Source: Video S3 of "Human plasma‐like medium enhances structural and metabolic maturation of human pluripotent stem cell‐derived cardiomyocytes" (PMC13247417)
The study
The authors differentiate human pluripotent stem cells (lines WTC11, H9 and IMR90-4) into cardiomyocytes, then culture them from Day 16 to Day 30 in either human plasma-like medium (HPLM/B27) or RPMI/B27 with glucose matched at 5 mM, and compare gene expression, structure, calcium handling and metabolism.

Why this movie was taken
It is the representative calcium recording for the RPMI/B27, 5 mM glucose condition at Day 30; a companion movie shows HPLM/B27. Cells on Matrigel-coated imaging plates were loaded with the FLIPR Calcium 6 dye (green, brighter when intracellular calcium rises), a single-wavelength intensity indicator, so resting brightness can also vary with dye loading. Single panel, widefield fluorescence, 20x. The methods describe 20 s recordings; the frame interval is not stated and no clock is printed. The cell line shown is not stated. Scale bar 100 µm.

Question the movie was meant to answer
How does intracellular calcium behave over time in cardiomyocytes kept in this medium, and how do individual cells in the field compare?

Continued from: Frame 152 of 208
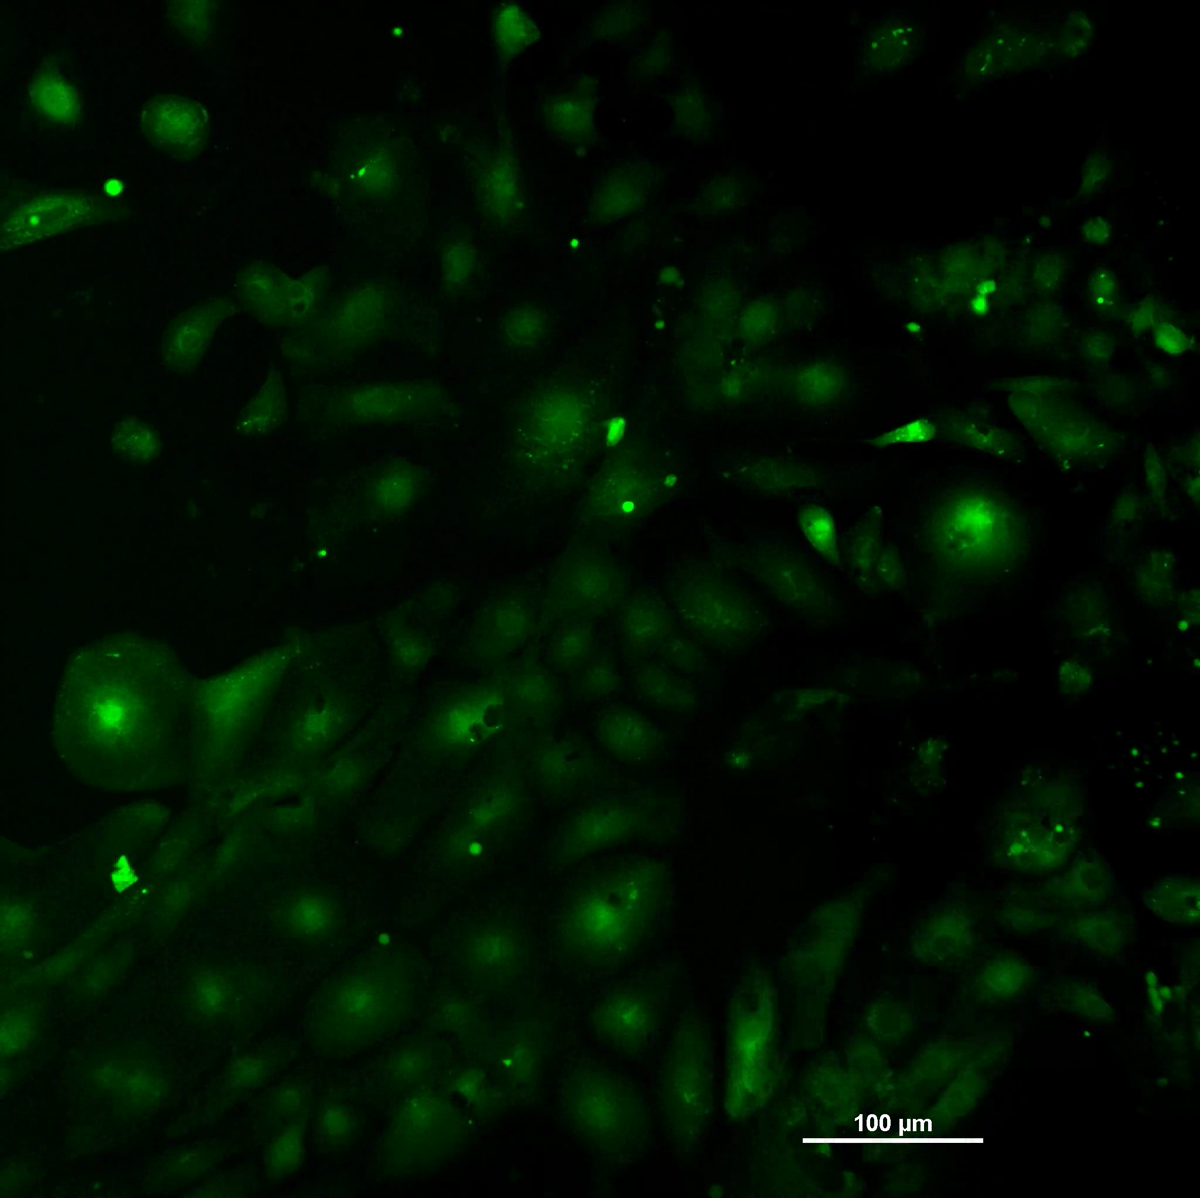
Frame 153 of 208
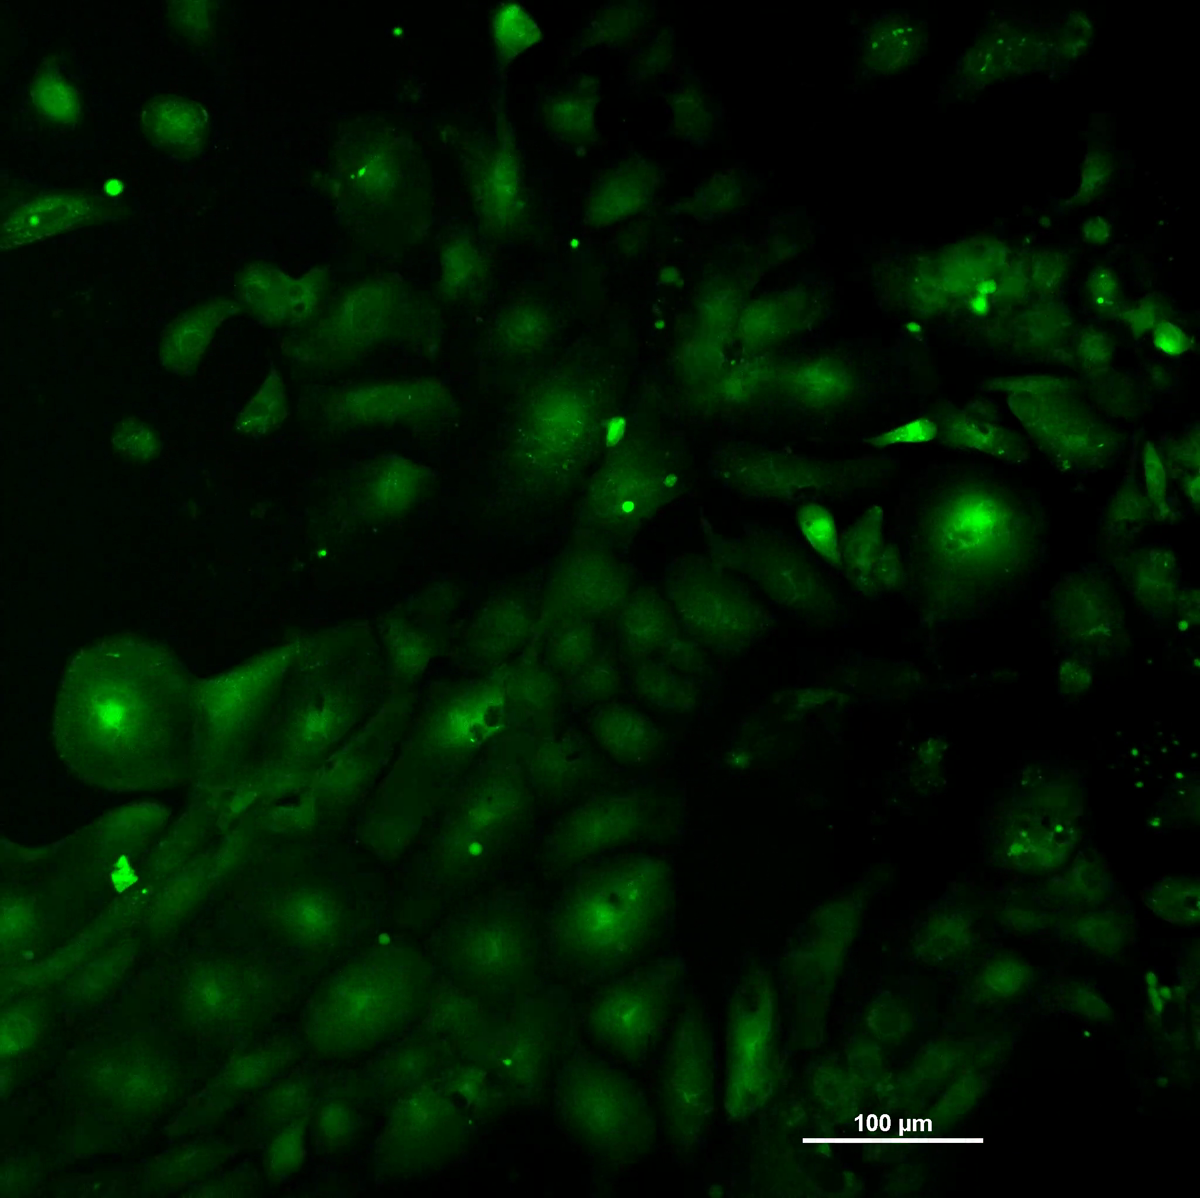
The sheet fires its tenth beat. In one frame, Calcium 6 signal refills the outer cytoplasm of the sheet, the cells above it, the crowded upper cluster and the small cells flanking the large round cell, again fitting one conducted action potential.

This beat follows the late ninth by only 12 frames, yet comes 27 after the eighth. Upstrokes at frames 19, 46, 73, 100, 126 and 153 thus keep a steady 26- to 27-frame spacing, while the beat between them varies: near mid-interval, late or absent. The late beat did not reset the rhythm. A regular source with a second, irregular one inserting extra beats explains this well, although a single pacemaker whose alternate impulses are sometimes delayed or blocked remains possible.

Lower-cluster myocytes rose one frame earlier and do not rise further, as at every other beat of this steady series. The regular source therefore probably lies on the cluster's side of the gap.

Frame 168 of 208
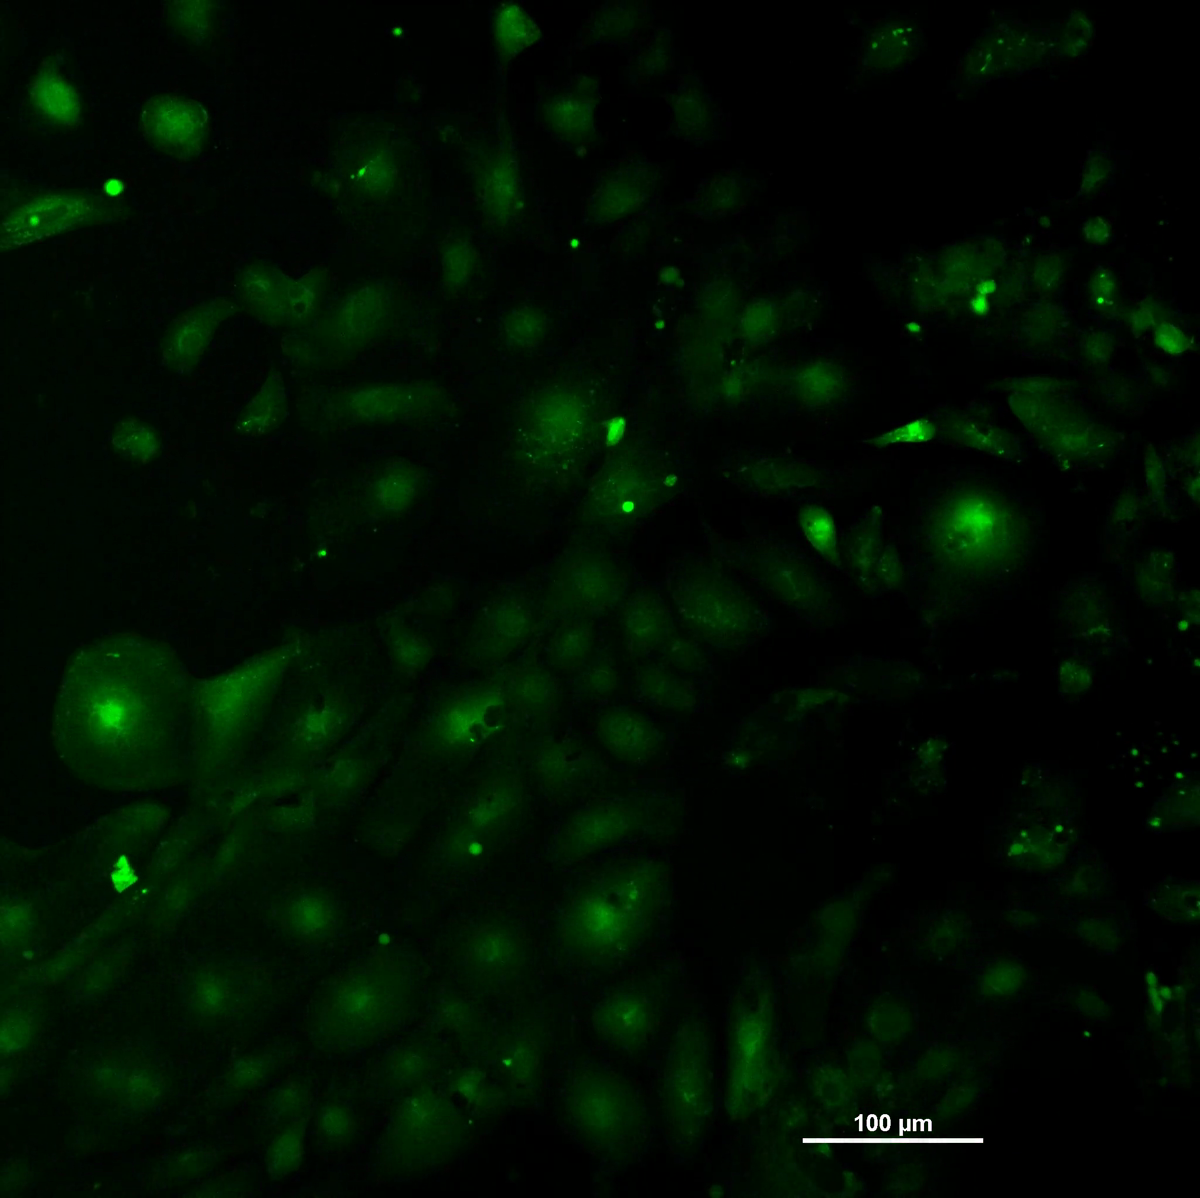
The sheet clears its tenth calcium transient and rests, with no new beat by frame 168. Calcium 6 signal stays high at frame 155, falls by frame 158, is low by frame 161 and then changes little. The upper cluster fades too, as does the bright compact cell at its outer edge, supporting that cell's coupling. The variable mid-interval beat was due near frame 166 and is now late or absent; the steady 27-frame series predicts the next upstroke near frame 180.

In the group above the sheet, the cell that flared after the sixth beat does so again: its round central region brightens by frame 155, two frames after the upstroke, and outlasts its fading cytoplasm. It hardly did so after the seventh and ninth beats. Such irregularity argues against simple passive filling of a nucleus and for occasional extra release nearby, though contraction into focus remains possible.

The lower cluster clears its transient and stays quiet. The round far-edge cell fires alone at frame 158, while its neighbour jumps at frame 167, as it did shortly before several earlier beats.

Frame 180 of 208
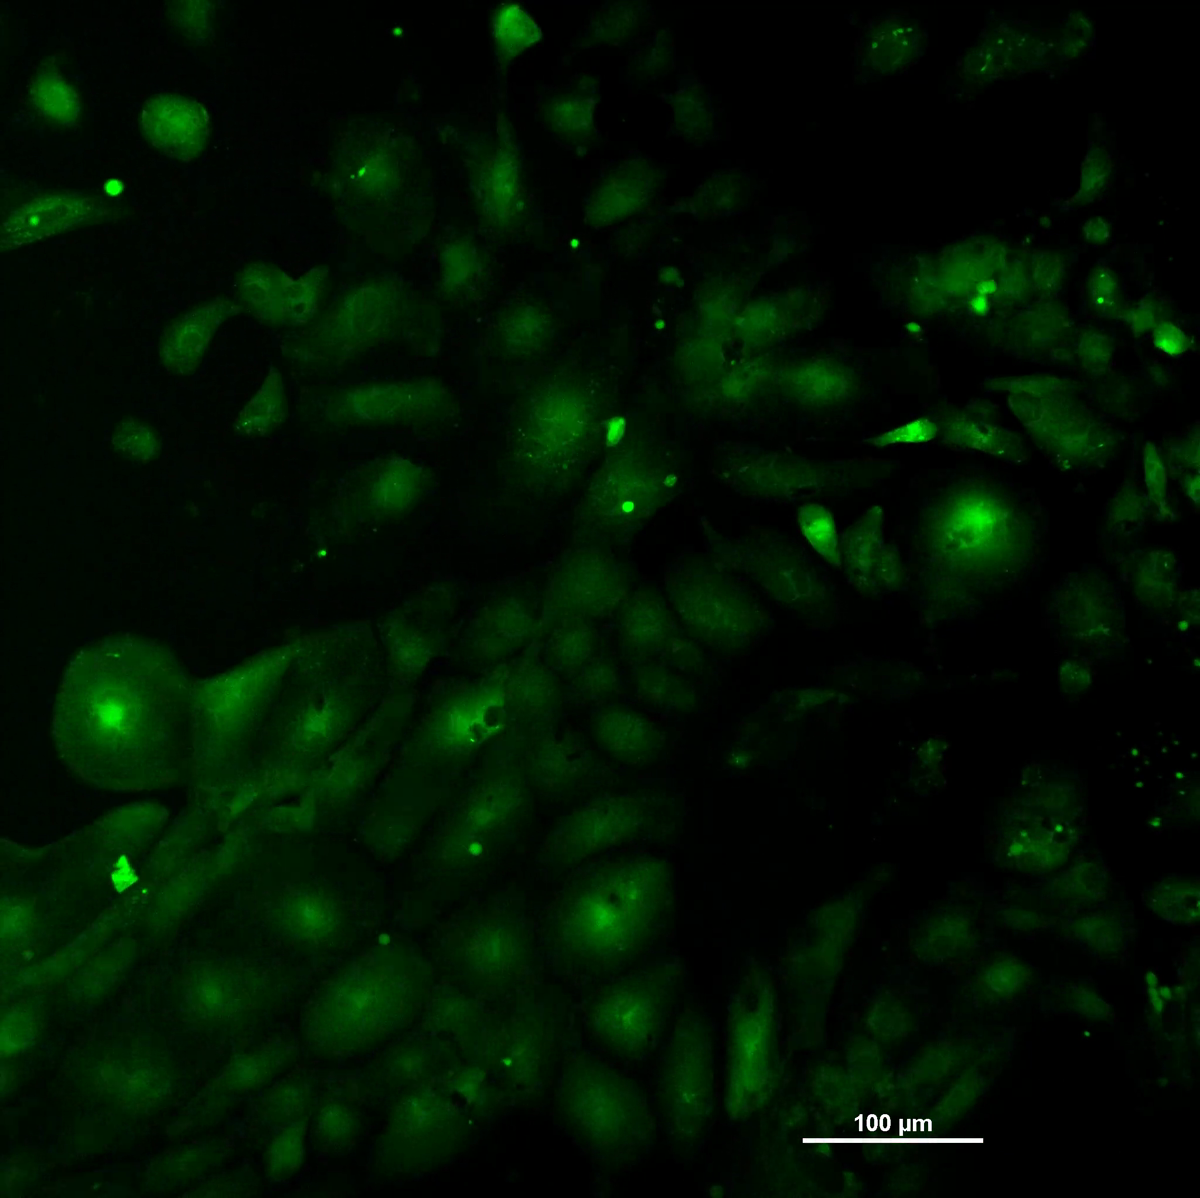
The sheet fires its eleventh beat, clears it, then fires its twelfth. Calcium 6 signal jumps at frame 169, falls clearly by frame 174 and is low by frames 176 to 178, then rises again at frame 180, when the steady 27-frame series predicted an upstroke. The upper cluster and spindle cells beyond the large round cell rise with both beats, so coupling holds.

The mid-interval beat was late, not missing: 16 frames after the tenth and only 11 before the twelfth, again without resetting the main series. Myocytes and their sarcoplasmic reticulum evidently recover enough in that time to release calcium again.

The two kinds of beat again spread differently. The eleventh reaches the lower cluster and the sheet in the same frame. The twelfth starts in the cluster's outer cells at frame 178, fills its other cells by 179 and enters the sheet at 180.

Recent mid-interval beats, at frames 113, 141 and 169, are spaced by 28 frames. That drift against the cluster-led series could reflect a second, slightly slower pacemaker, or growing conduction delay in every other impulse; a second pacemaker predicts a beat near frame 197.

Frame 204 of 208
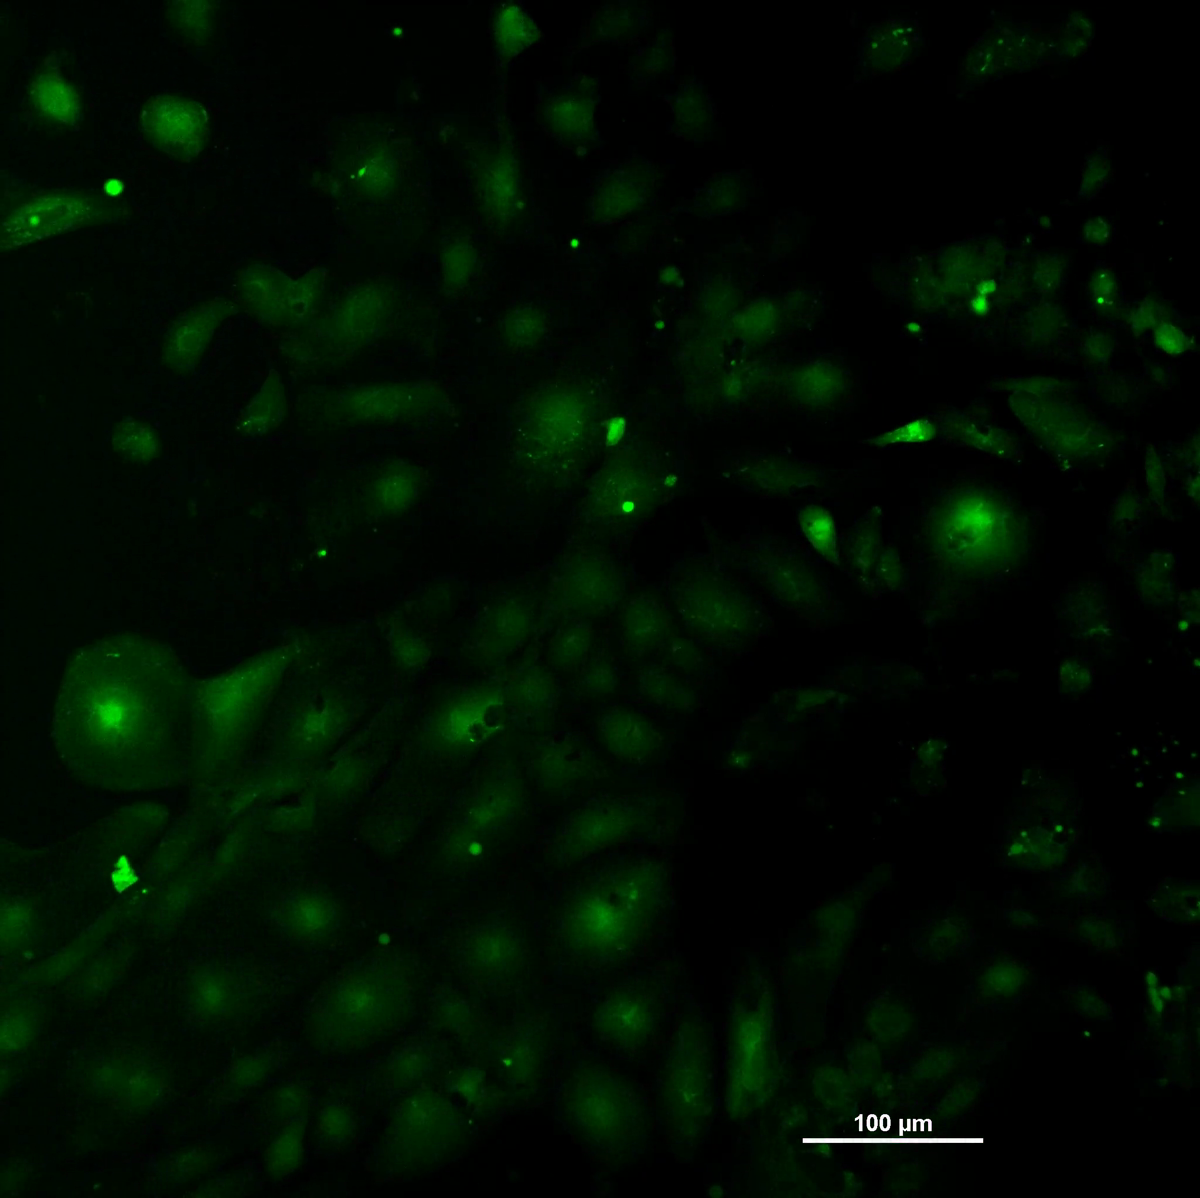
The sheet clears its twelfth transient, fires a thirteenth beat and clears that too. Calcium 6 signal stays high at frame 184, is low by 188, rises at 192, is high at 196, then falls through 200 to a low phase at 204. The upper cluster and the large round cell's outer cytoplasm follow, so the coupled group still fires as one.

This time the order runs the other way. At frame 192 the part of the sheet farthest from the gap is already up, while the upper cluster and the lower cluster complete their rise only at frame 193. The mid-interval beat therefore probably entered through the sheet and invaded the lower cluster, so the gap conducts in both directions.

It comes 12 frames after the twelfth, so the slower second pacemaker that predicted a beat near frame 197 is not supported. The delay lengthened over two cycles, then shortened; an irregular second source or variably recovering conduction would do this. The cluster's series predicts its next lead near frame 205.

Beside the lower cluster, the small fast cell at the field's edge brightens near frame 203 while the sheet rests, still on its own rhythm of about nine frames. The round far-edge cell fires alone at frame 197.

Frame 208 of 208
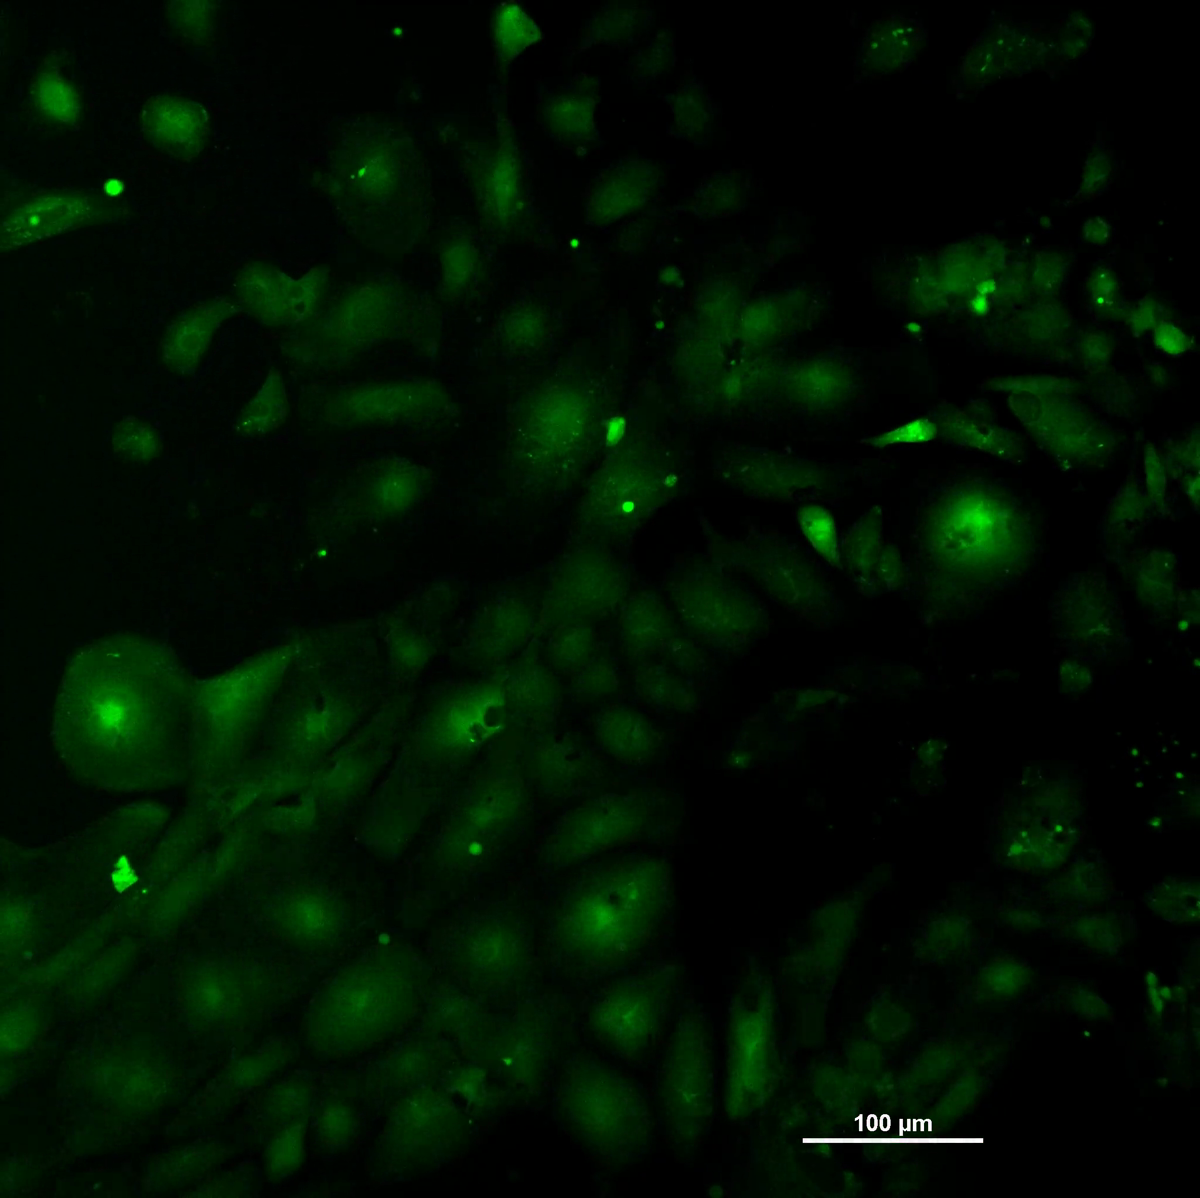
The sheet fires its fourteenth beat, and the recording ends before it recovers. Calcium 6 signal jumps through the outer cytoplasm at frame 205 and stays high through frame 208, so at first action-potential-triggered release outweighs clearance by SERCA and the exchanger. The upper cluster, the large round cell with its small neighbours, the cells above the sheet and the lower cluster rise within the same frame, so the coupled group holds together to the end.

The upstroke comes 13 frames after the thirteenth and 25 after the twelfth. The lower cluster fires right when its own series was due but without its usual lead. Perhaps both sources fired nearly together, or the sheet's impulse arrived first; one beat cannot say which.

The fast cell at the field's edge beside the cluster fades meanwhile. Calcium thus cycles together in the sheet and its coupled neighbours but irregularly in time, while a few cells keep independent rhythms or stay silent.

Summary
These Day 30 cardiomyocytes cycle calcium spontaneously. The sheet, the cells above it, the crowded upper cluster and the lower cluster across the gap share all 14 beats, usually within one or two frames of each other. This fits an action potential conducted through gap junctions that opens L-type channels and triggers sarcoplasmic reticulum release. Calcium 6 signal jumps in one or two frames, stays high for several, then falls fast and later slowly, probably as SERCA and the sodium-calcium exchanger clear the calcium.

Upstrokes in the sheet come at frames 5, 19, 46, 60, 73, 100, 113, 126, 141, 153, 169, 180, 192 and 205. If the 208 frames span 20 s, that is roughly 40 beats per minute. Most intervals are 11 to 16 frames (1.1 to 1.5 s), but two are 27 frames (2.6 s). Every second or so of rest is enough for another release. Overall brightness drifts down, probably partly from bleaching, bright cells start saturated and dark areas later reach zero, so absolute levels cannot be compared across the movie.

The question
The movie answers the question partly. Calcium rises repeatedly and almost together in the coupled group: frame 60 shows a shared upstroke, frames 112 and 152 the sheet's low phase, and frame 208 the last beat. Timing is uneven, with long gaps at frames 19–46 and 73–100. Cells differ in order and rhythm. The lower cluster fires one to two frames before the sheet at many beats (frames 98–100, 152–153) and clears calcium sooner. The round far-edge cell cycles alone every 18 to 25 frames, a small cell at the edge beside the lower cluster every seven to nine, and two other isolated cells stay silent. The triangular cell and its round neighbour do cycle with the sheet, most clearly in the round cell's thin margin. Resting calcium and amplitude cannot be compared between cells because dye loading, thickness, saturation and haze vary. One unpaced field cannot show that the medium causes the irregularity: the companion HPLM/B27 field fires evenly every 25 to 26 frames, but a contraction movie from this same medium also looks regular.

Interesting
1. Beats of the sheet at frames 19, 46, 73, 100, 126, 153 and 180 are all led by the lower cluster, and its outer cells rise first at several of them. The beats between, when they occur, mostly reach both together or, at frame 192, start in the sheet. This suggests two sources, a regular one at or beyond the cluster and an irregular one elsewhere. I am confident of the order, less so of the mechanism, since a single pacemaker with changing routes could look alike and sources may lie outside the field. Cultured heart-cell monolayers with less connexin 43 message also showed more activation sites and less regular beating (PMC4452796). Wider, faster voltage-dye imaging with pacing from either side would decide.

2. The cluster's roughly 27-frame series continues unshifted by the extra beats it also joins. A protected or out-of-view pacemaker could do this. The delay from cluster to sheet, about 0.1 s, suggests weak coupling at the gap. My confidence is moderate. Connexin 43 staining, cutting the link or blocking gap junctions would test it. One isolated far-edge cell shares the group's beats from frame 46 on and its two long pauses, yet often rises one to four frames early, which hints at connections beyond the field.

3. In one cell above the sheet, a round central region flares after some beats, strongly after those at frames 60, 100 and 153 but hardly at 113 or 141, and outlasts the cytoplasm. Occasional extra calcium release or nuclear calcium is possible, but contraction into focus could look similar. My confidence is low. A nuclear-targeted indicator, confocal imaging and a contraction inhibitor would decide.

